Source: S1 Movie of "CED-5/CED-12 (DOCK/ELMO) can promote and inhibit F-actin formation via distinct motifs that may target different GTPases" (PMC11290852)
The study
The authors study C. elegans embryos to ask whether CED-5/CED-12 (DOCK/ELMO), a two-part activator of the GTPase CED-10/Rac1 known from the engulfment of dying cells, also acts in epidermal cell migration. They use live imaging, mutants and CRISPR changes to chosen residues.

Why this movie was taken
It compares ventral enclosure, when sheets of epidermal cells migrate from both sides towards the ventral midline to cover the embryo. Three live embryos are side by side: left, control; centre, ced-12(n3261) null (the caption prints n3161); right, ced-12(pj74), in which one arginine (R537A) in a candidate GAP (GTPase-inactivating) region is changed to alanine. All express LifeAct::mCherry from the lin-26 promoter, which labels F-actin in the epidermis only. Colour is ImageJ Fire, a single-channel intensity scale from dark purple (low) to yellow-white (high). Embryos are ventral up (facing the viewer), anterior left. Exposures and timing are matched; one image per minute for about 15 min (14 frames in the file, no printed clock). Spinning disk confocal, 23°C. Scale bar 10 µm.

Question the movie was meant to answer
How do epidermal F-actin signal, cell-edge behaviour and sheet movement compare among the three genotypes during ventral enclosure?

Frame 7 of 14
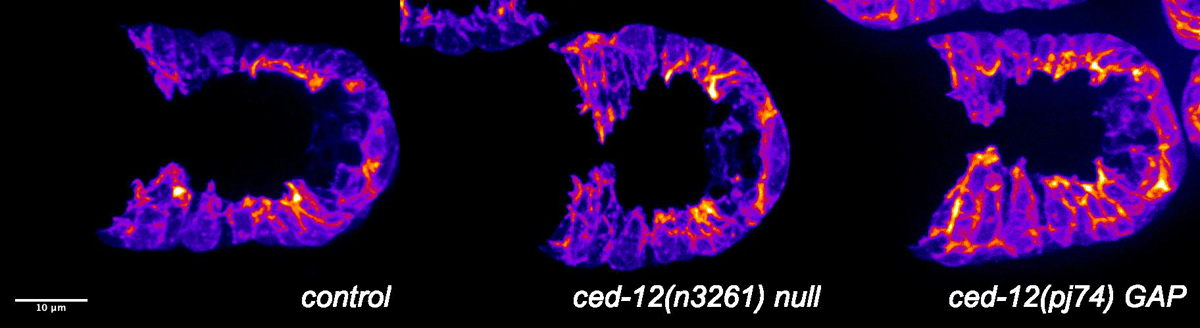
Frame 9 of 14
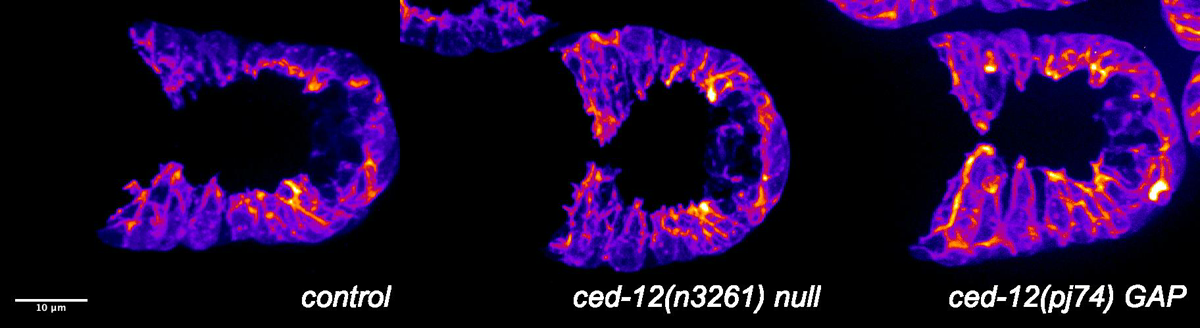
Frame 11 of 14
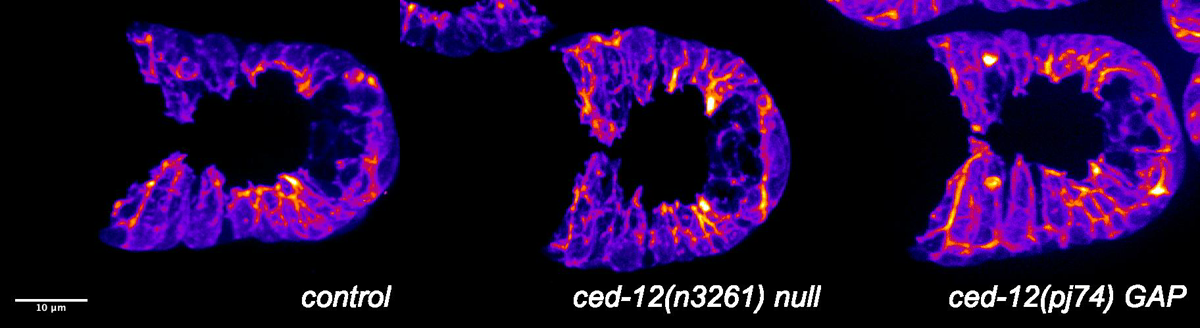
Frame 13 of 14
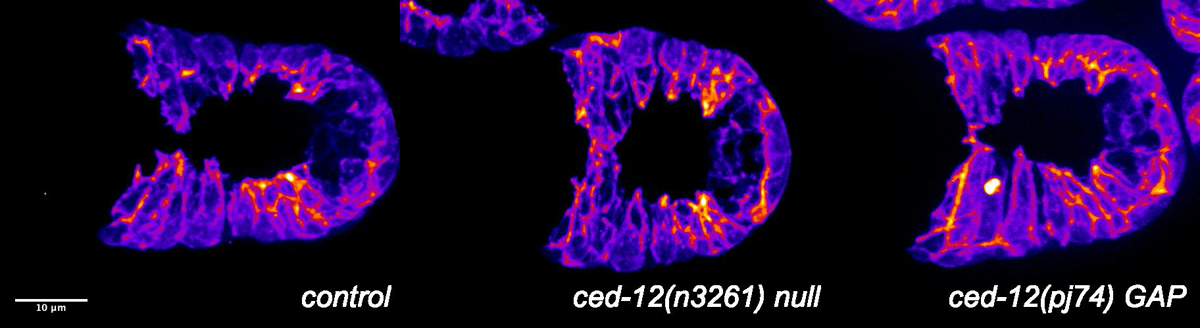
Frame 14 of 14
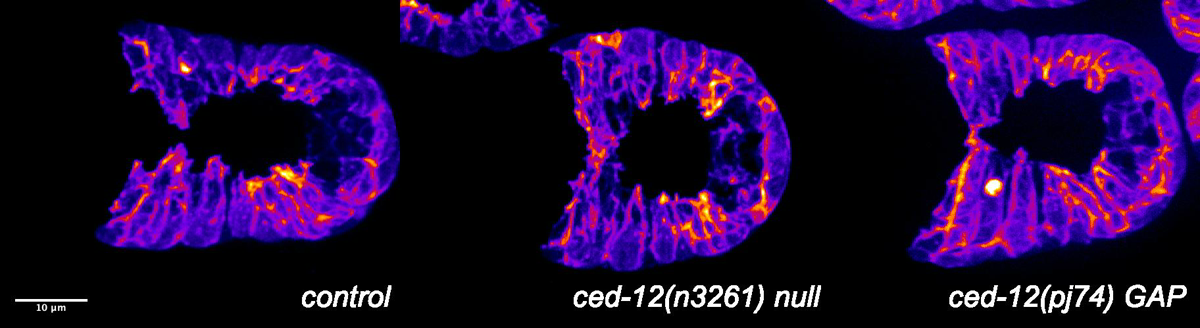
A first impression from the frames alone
The ring's actin polarises into an edge-facing cap while a faint ring remains, so it may not collapse. At frame 11 the ring is fairly complete but already brighter on the side facing the leading edge; at frame 12 a thick crescent occupies that side while the rest stays visible; at 13 it reads as a bar; at 14 a compact bright focus sits beside a still visible faint ring. This fits actin gathering on one pole of a persistent compartment 2-3 µm across better than a shrinking ring. Known systems offer several versions: a phagocytic or macropinocytic cup, an actin flash on a phagosome, or an actin cap or comet that propels a vesicle away from the edge. The polarity toward the edge is not explained by the notes' contraction account. The compartment is inferred, since no membrane is labelled.

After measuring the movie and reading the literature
Actin caps one side of an engulfed corpse
In one control worm embryo, the actin shell around what is almost certainly a dying cell being swallowed by the skin becomes a bright cap on one side within about two to three minutes; whether the rest of the shell persists is not settled.

First, what failed or could not be done. There is no membrane or CED-1 label and no z-stack, so a persisting compartment cannot be proved. The test that could be run, comparing the faint ring with 600 random positions in the same sheet, detects the ring at frames 11 and 12 (0.5% of random positions do as well) but not at 13 (51%) or 14 (15%).

During ventral enclosure the worm's skin cells crawl to the midline and, meanwhile, eat three dying neighbours, corpses C1, C2 and C3. The object in question is almost certainly C1: it sits where the paper's cartoon puts C1 and looks like the rings that the authors mark with the corpse receptor CED-1. That is inferred.

The cap is real. In this one control corpse, edge-side against opposite-side actin goes from 64/56 at frame 10 to 170/69 at 12 and 166/38 at 14. Polarity at 12-14 exceeds nearly all random positions (0-5% reach it), whatever centre is chosen; at 10 and 11 it is ordinary. The final focus is display-clipped. There is no splice or gain jump.

Does the ring persist? By line profile, frame 14 has two walls about 2.2 µm apart, and the radius does not fall from 12. But the failed test means texture, a neighbouring border or a change of focus could supply that faint ring. I put persistence at 55% and a shrinking ring at 25%.

Other sites: uneven actin appears at 4 of 4 measured sites in two embryos, facing the edge at 3 and away at 1, pj74 C2, for nearly all seeds. So 'toward the edge' is no rule, and the general ventral actin bias in leading cells (Fig 1D) cannot explain every case. In pj74, C1 ends as a ball and vanishes by frame 12, while C2 becomes a spot almost ring-sized. The single S1 null embryo shows no clear sequence; the S2 nulls show a ring or cup but no focus.

The paper already identifies and measures actin around these corpses, and its stills show crescents on C1 and C3. Earlier work reports actin under pseudopods until closure and its loss after engulfment. What I did not find in print is the ring-to-cap time course, here in one control corpse. It is a small detail of an ordinary process; mechanism is untested. CED-1 and membrane labels with fast z-stacks would settle it.

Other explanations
(1) Shrinking or contracting ring, 25%: for, bright area 2.01 to 1.00 µm2, faint ring not separable from texture at 13-14, pj74 C1 ends as a ball; against, walls about 2.2 µm apart at 14 by line profile, pj74 C2 becomes a spot 2.1 µm across, nearly ring-sized. (2) Change of focal depth through a curved cap, 35% as contributor: for, ring fades at 13, pj74 C2 appears to fill in; against, cap direction steady at 12-14 over all seeds (86 to 134 degrees, where 90 points at the edge). (3) General ventral actin bias of leading cells lighting the near side, 15%: for, Fig 1D shows more ventral than dorsal actin in leading cells; against, pj74 C2 is brightest on its dorsal side. (4) Comet driving the phagosome inward, 5%: for, the cap trails inward movement (control about 0.7 µm in 2 min; pj74 C1 about 1.6 µm in 3 min); against, no tail, tissue not subtracted, pj74 C2 opposite. (5) Macropinosome, 4%: against, position and CED-1 rings in the figures. (6) Neighbouring border posing as the faint ring at 14, 20%: for; against, curved walls move with the cap by eye. (7) Splice, gain or bleaching artefact, <3%. Rivals overlap.

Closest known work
Nearest: PMC11290852 (source, opened), same strain, stage and corpses; shows one-sided actin in stills. Left as new: only the minute-by-minute change from ring to cap, in one control corpse. PMC6107108 (opened, passages): C1-C3 engulfed by named ventral cells soon after enclosure starts; GFP::moesin marks actin under extending pseudopods and their fusion; no polar cap in the passages read. PMC2751444 (opened, passages): ACT-5::GFP clusters around corpses early and disappears after full engulfment, which fits the loss in pj74 C1; no polarity. PMC3260314 (opened, passages): PIKI-1 on pseudopods then on the C3 phagosome; not actin. PMC3656144 and PMC3072968 (opened, passages): actin halos on germline corpses, presence or absence. PMC6819981 (opened, passages): F-actin-rich cups in macrophages. PMC5380344 (abstract only): Rac1/RhoA timing at mammalian cups.

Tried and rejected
Automatic ring fitting drifted once the cap dominated; hand seeds and then jittered seeds with 600 random positions per frame replaced it. The last test went against my first report: the faint ring at 13-14 and the polarity at 10-11 do not stand out. A blind largest-patch measure picked neighbouring borders at control frames 8-11 and at control C2 outside 6-8; unused. Edge-facing rule rejected (pj74 C2: all seeds more than 120 degrees from the edge at frames 7-9, 89% at 10). S2 cannot test control behaviour. Ten searches found no description of this redistribution around C. elegans corpses; the search covers open titles and abstracts only, and phagosomal-sealing work recalled from memory was not retrieved.

